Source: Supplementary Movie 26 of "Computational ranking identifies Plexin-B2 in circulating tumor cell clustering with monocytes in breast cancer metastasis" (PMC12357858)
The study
The authors ask whether the transmembrane protein Plexin-B2 (PLXNB2, PB2) on breast cancer cells, and semaphorins that can bind it, affect how tumor cells associate with each other and with blood cells.

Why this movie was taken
It is one of four conditions of a tumor cell-monocyte clustering assay, combining control or PLXNB2-knockout tumor cells with monocytes given control or SEMA4A siRNA. Here, human MDA-MB-231 breast cancer cells with PLXNB2 knocked out are mixed with human THP1 monocytic cells transfected with SEMA4A siRNA (knockdown). Tumor cells are green (Luc2-eGFP label) and THP1 cells yellow (the dye is not named); the colors are stated for the matching assays in the same figure. The assay protocol mixes tumor and immune cells at 1:4 in non-adhesive PolyHema-coated 96-well plates, imaged in an IncuCyte. Single panel, field 1.70 x 1.27 mm, scale bar 300 µm. Only 6 frames; no clock is printed and the frame interval is not stated.

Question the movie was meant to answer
How do tumor cells lacking PLXNB2 and monocytes with reduced SEMA4A arrange themselves relative to each other over time in a mixed suspension?

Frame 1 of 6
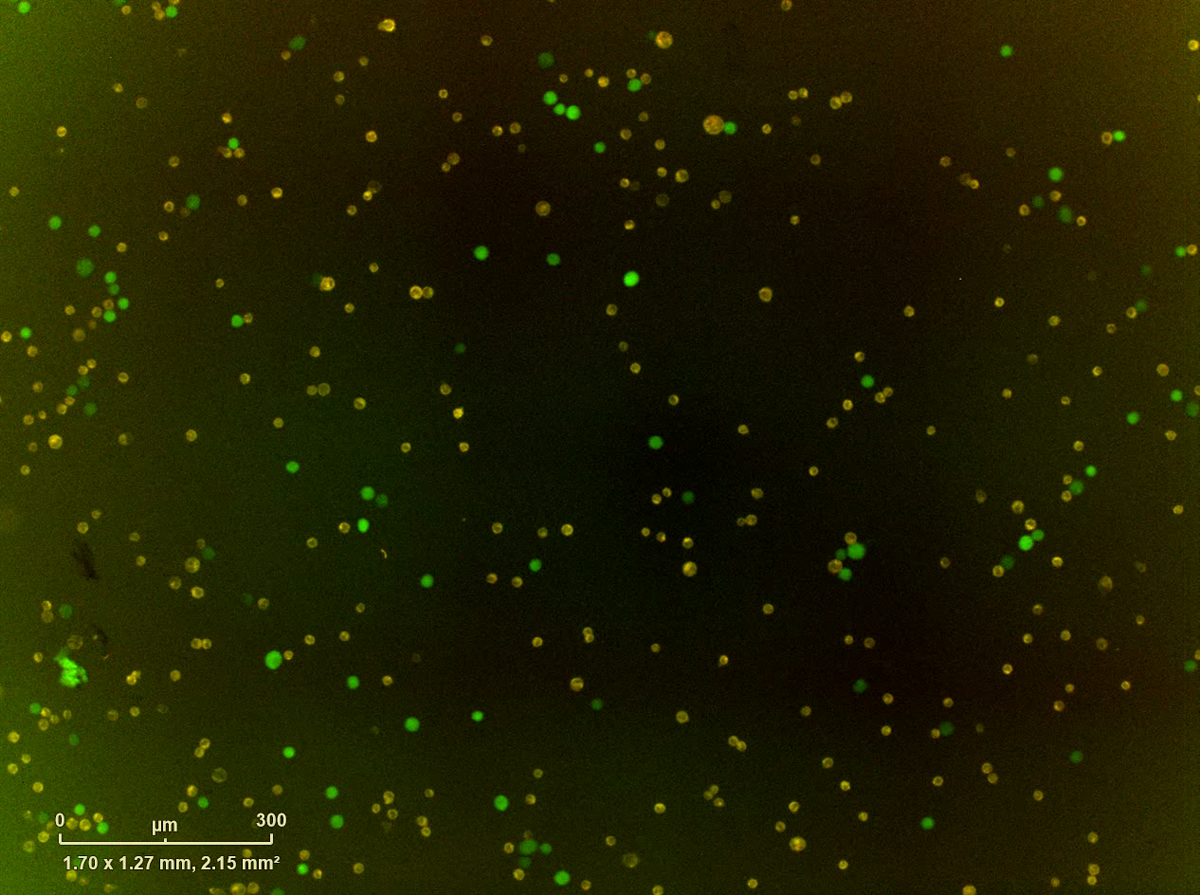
Two cell types that could adhere to each other have been mixed where neither can readily grip the substrate. MDA-MB-231 breast cancer cells, marked by eGFP, normally spread on a dish, but on PolyHema they stay round, so cell-cell contacts are the main attachment left to them. THP1 monocytic cells, dye-labelled, smaller and clearly more numerous, as the 1:4 mix intends, naturally live in suspension. Plexin-B2 is a surface receptor for class 4 semaphorins, and membrane-bound SEMA4A on a monocyte could engage it when two cells touch, through direct binding or by signalling that alters adhesion and the cytoskeleton. In transfected fibroblasts Plexin-B2 also supports moderate homophilic aggregation (PMC1215486), so its loss could weaken tumor-tumor contacts too. Here the tumor cells lack the receptor and the monocytes have reduced SEMA4A, so this condition tests what association remains when both candidate partners are compromised; any effect needs the companion conditions for comparison.

At this point the population is largely dispersed. Most cells of both types are single and rounded, with scattered pairs and a few groups of three to five, including tumor-tumor and tumor-monocyte neighbours. These may be chance contacts from settling or incomplete dissociation, since one frame cannot show adhesion. The jagged eGFP-channel object near the lower left has no round cell outlines, so it could be debris or a clump of damaged or misshapen tumor cells carried over from dissociation.

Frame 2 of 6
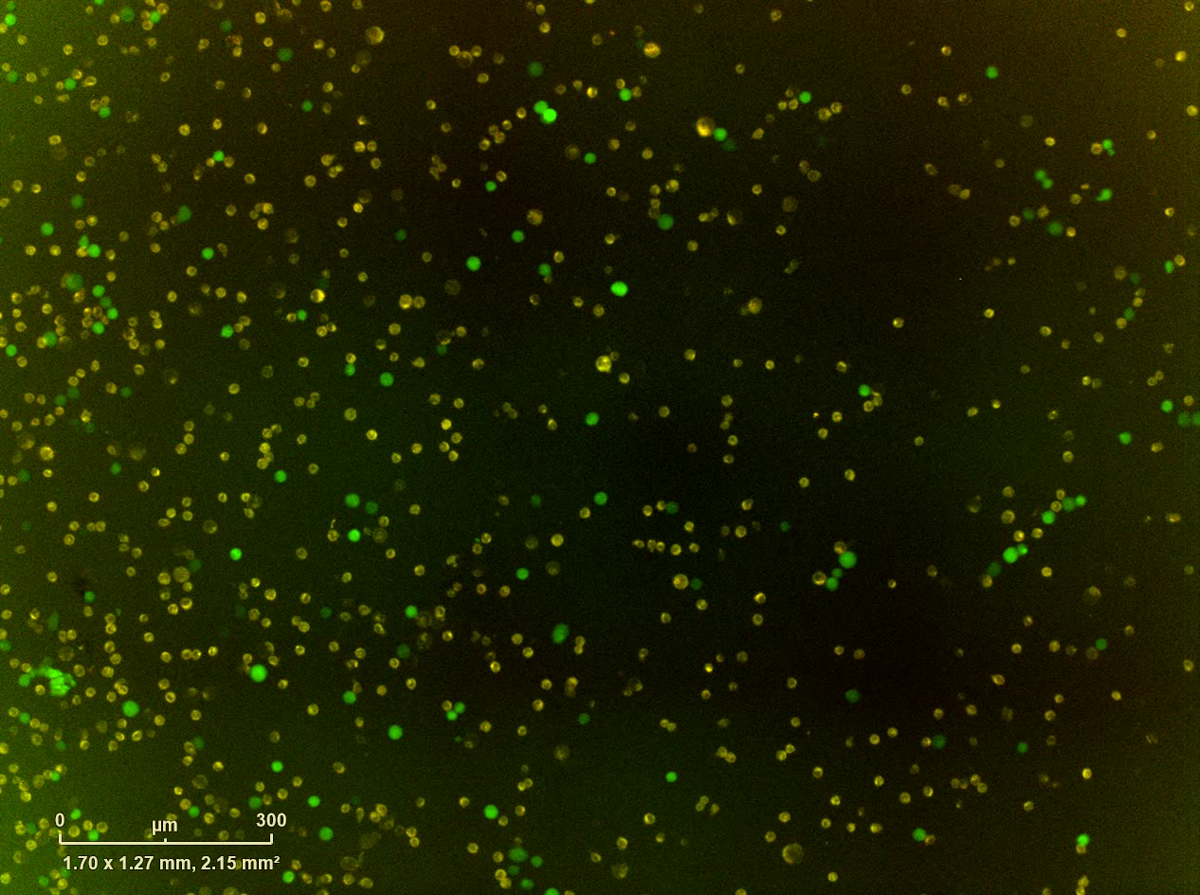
Both cell types are joining the imaged layer, so each tumor cell now has more potential partners. THP1 cells have slightly more than doubled and tumor cells have risen by about half, and both gains are steepest on the left side of the field, while many original tumor cells and pairs can be recognised near their earlier places. Late settling or drift within the well probably explains this better than division, because the gain is uneven, shared by both types, and largest for the smaller cells, which would settle more slowly. The first frame therefore undercounted both populations, monocytes most.

Despite this crowding, the newcomers remain mostly single, in pairs or in short strings, without obvious collection around tumor cells. More tumor cells now have a THP1 neighbour, but that is largely what the extra density alone would give. Tumor cells lacking PLXNB2 can still come together: the upper trio is more compact, and several cells on the right now form a looser chain with monocytes alongside. Some mixed neighbours also persist. Other adhesion molecules may hold these contacts, but shared drift could keep neighbours together too, so contact alone does not establish binding.

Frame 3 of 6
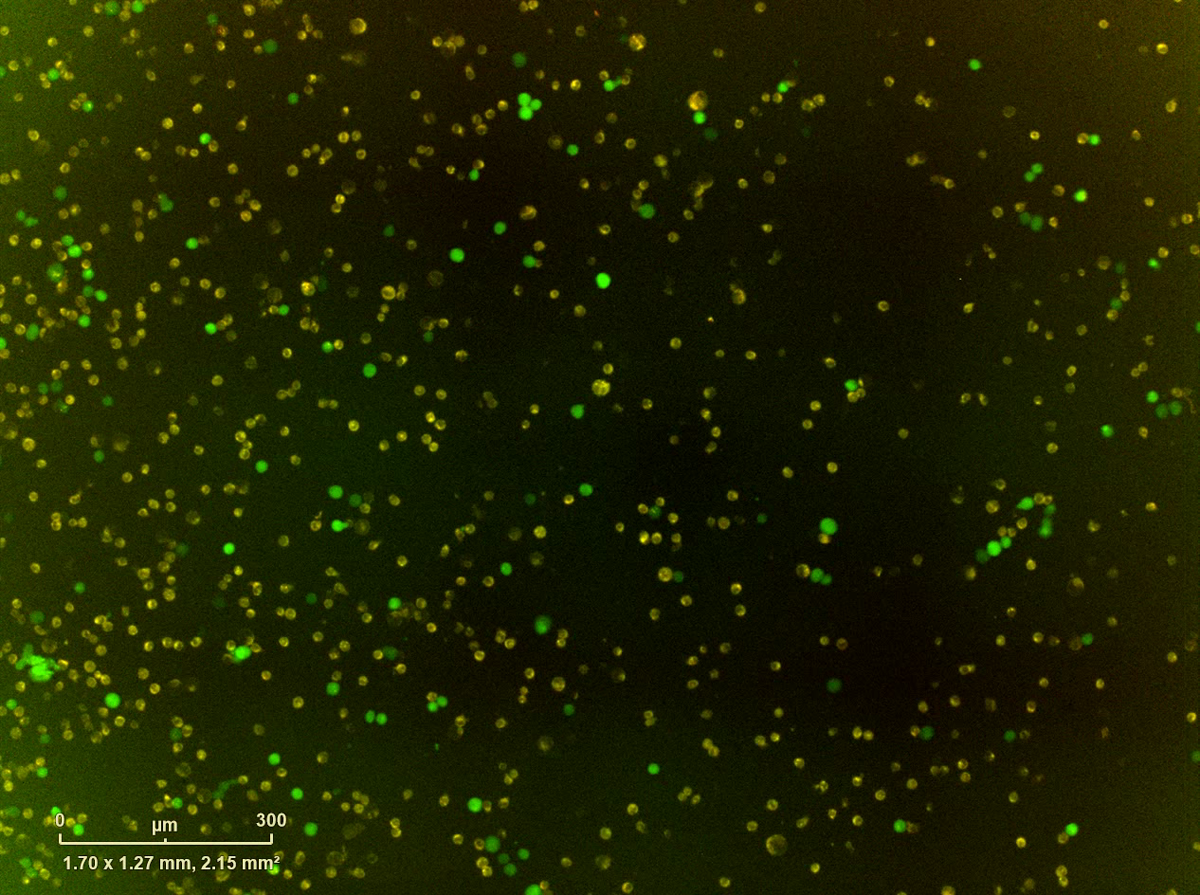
Tumor cells lacking PLXNB2 are starting to associate with each other, while the mixture as a whole stays dispersed. Roughly a fifth of them now have another tumor cell as an immediate neighbour, up from about a tenth and well above what random placement at this density would give. Most neighbours keep their arrangement through a shared shift of the whole field, so only changes in spacing count. Cell density has levelled off, suggesting that most settling is over.

Individual tumor groups show both outcomes. The upper cells form a clear triplet and the chain on the right bends into a tighter group, yet the largest cell of the trio right of centre separates from its two partners, taking a monocyte with it. Losing the receptor therefore does not prevent tumor-tumor association here, but some contacts are weak or were only chance proximity.

Mixed contacts remain local: about four monocytes now crowd a large tumor cell at lower left that had one or two beside it before, while most other tumor cells gain few partners. A few monocytes look teardrop-shaped, so active motility probably adds to passive drift. Residual SEMA4A or unrelated adhesion molecules could support these contacts.

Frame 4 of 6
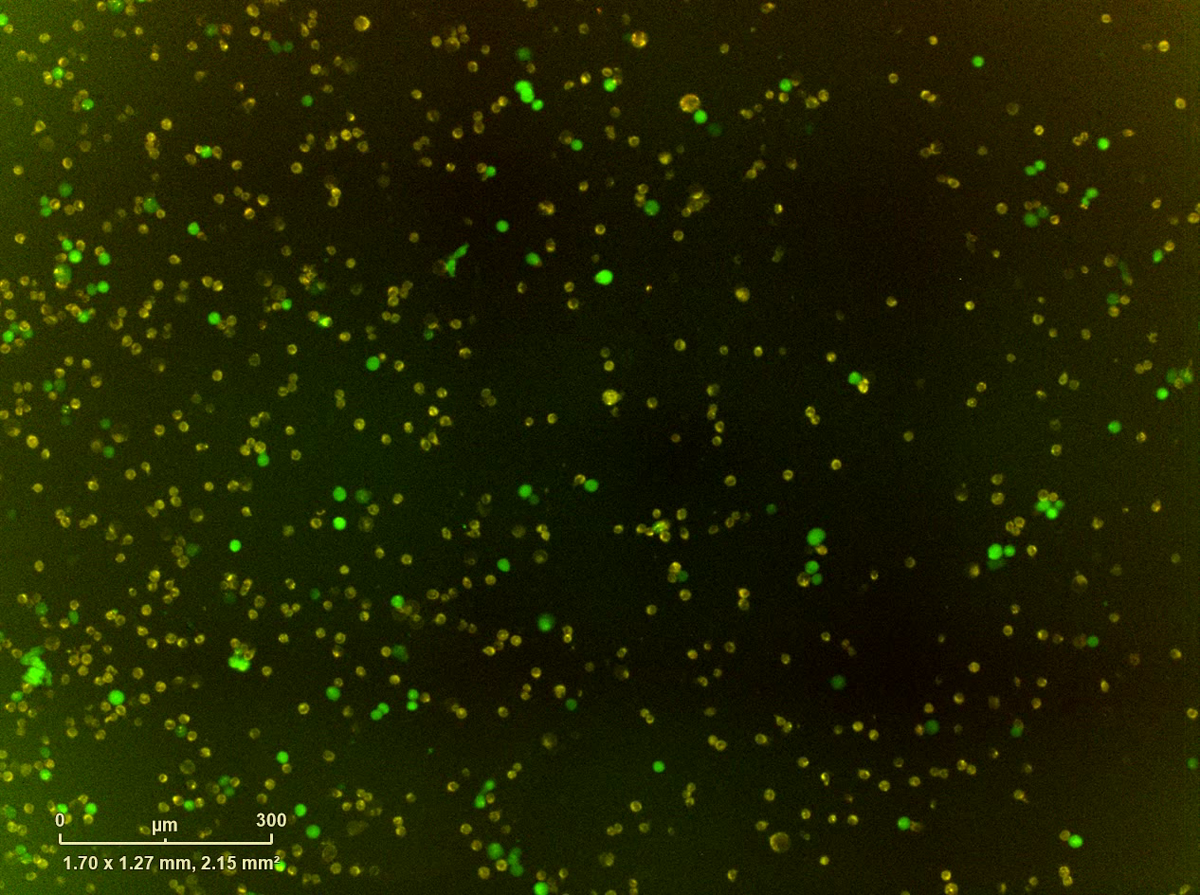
Small groups are tightening while most of the mixture stays dispersed. The tumor-cell chain on the right has resolved into two compact groups, one with monocytes pressed against it. Near the field's centre, loosely spaced monocytes have drawn in around a faint eGFP-positive cell. These neighbours close their gaps instead of simply drifting together, which favours real adhesion, probably through molecules other than Plexin-B2 and perhaps some residual SEMA4A. Neither contact type is therefore abolished here.

The largest cell of the trio right of centre has moved back toward its partners, with a monocyte between them, so its earlier separation was not lasting.

Some tumor cells are also changing shape or number. Where one isolated round cell lay left of centre, two elongated eGFP-positive bodies now meet end to end, about 50 µm long together, with a faint THP1 cell against one of them. Their summed eGFP is only slightly above that of the earlier single cell, so division with the daughters stretched out is plausible; a second cell could instead have arrived, since two tumor cells nearby have left their earlier places. The monocyte-associated tumor cell at lower left is now two-lobed, from division, a second tumor cell joining, or blebbing in a stressed cell.

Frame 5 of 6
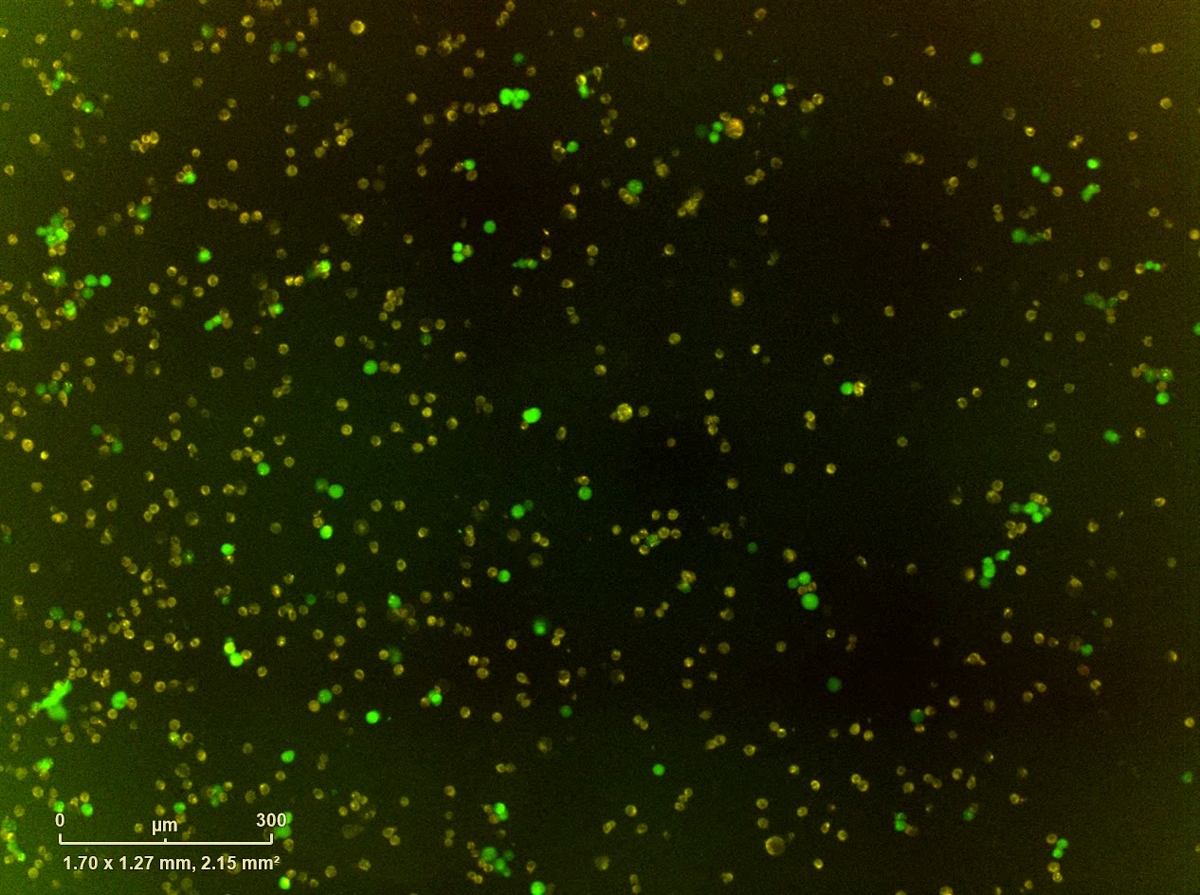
Tumor cells lacking PLXNB2 keep gathering into small groups, while most monocytes stay single or in pairs. Tumor-tumor neighbours remain well above chance, whereas the share of tumor cells with a THP1 neighbour has not grown and is close to what crowding alone would give. A compact group of about five tumor cells, with a few monocytes at its edge, has formed near the upper left, and two tumor cells now touch a large THP1 cell in the upper middle. The trio right of centre is tighter, its largest cell now on the opposite side of its partners and monocytes held between them. Rolling or rearrangement without dispersal suggests cohesion, probably through adhesion molecules that do not require Plexin-B2, such as ICAM1, which mediates clustering in other triple-negative breast cancers (PMC8358026).

Some mixed contacts are also durable: the central faint tumor cell rounds out again but is still bordered by about four monocytes.

The two bodies left of centre are now a rounded, similar-sized tumor pair beside a cell carrying both eGFP and THP1 dye. The lobed cell at lower left resolves into two round bodies, one as rich in THP1 dye as a monocyte. More such double-signal bodies appear elsewhere, so monocytes probably lie over tumor cells; uptake or dye transfer is also possible. A second tumor cell left of centre, with a monocyte attached, has become elongated and ragged.

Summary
On PolyHema, MDA-MB-231 cells cannot readily spread, so chance encounters followed by cell-cell adhesion determine whether groups form. No clock or interval is given, so timing is by frame number; frame 6 repeats frame 5, so there are five distinct time points.

In frame 1, both cell types are mostly single and rounded. By frame 2, THP1 cells have slightly more than doubled and tumor cells have risen by about half, probably by settling or drift, and density then roughly levels off. From frame 3, local contacts form, loosen and re-form. The upper tumor triplet becomes compact and stays together, while the chain on the right condenses into two groups by frame 4. In frame 5, more small eGFP-positive groups are present and the trio right of centre has rearranged without dispersing. Most THP1 cells remain single or in pairs, though a central tumor cell keeps about four monocytes around it. Cell area in contiguous groups above about 1000 µm² (roughly four or five cells) rises only from 9% to 20%. The Plexin-B2-deficient tumor cells therefore retain some cohesion, probably through other adhesion molecules, but no large mixed aggregate forms.

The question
Tumor cells lacking PLXNB2 and SEMA4A-knockdown monocytes remain largely dispersed. Tumor cells form small groups with each other: about 15 to 23% have a tumor neighbour in frames 3 to 5, against about 6% expected from density. Tumor-monocyte contacts stay close to or slightly above chance and do not grow after frame 2. Some persist, so association is not abolished.

The companion wells show what more clustering looks like. With both proteins present, the same area measure climbs from 17% to 74% and large mixed aggregates form. The two single-loss wells end between, at 35% (SEMA4A knockdown alone) and 26% (PLXNB2 knockout alone), and at the end their tumor cells have THP1 neighbours more clearly above chance than here. The order fits roles for both proteins, with this double-loss well the least clustered. However, each condition is one field, the well with both proteins holds about twice as many cells, and residual SEMA4A is not shown. The movies alone therefore cannot separate the two contributions or establish that SEMA4A acts through Plexin-B2; that needs replicate wells at matched density.

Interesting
First, an unusually large THP1 cell in the upper middle appears to keep a tumor neighbour throughout, changes orientation relative to it, and touches two tumor cells in frame 5 after moving about 55 µm. It may be a more adhesive, macrophage-like or polyploid cell. Confidence is moderate for the persistent contact and low for the cause. Staining for CD11b and DNA content, with gentle shear, would test this.

Second, the round tumor cell left of centre (frame 3) is replaced by two elongated bodies joined end to end (frame 4) and by two rounded, similar-sized cells (frame 5). Summed eGFP hardly changes from frame 3 to 4, which fits division, but arrival of a second cell is not excluded. Confidence is low to moderate; a nuclear reporter and faster imaging would decide.

Third, bodies carrying both strong eGFP and THP1 dye go from none in frame 1 to about eleven in frame 5, and the companion wells show the same trend. Monocytes lying over tumor cells is the simplest reading; engulfment, dye transfer or fusion would matter more. Confidence is high for the increase and low for the cause. Confocal sections would separate these.

Fourth, some isolated tumor cells seem to relocate by about 100 µm or more between frames while nearby groups stay put. Weak anchorage may let currents move them, increasing encounters; active migration is possible. Confidence is low because identities are uncertain. Tracking beside inert beads, with and without an actomyosin inhibitor, would separate these.

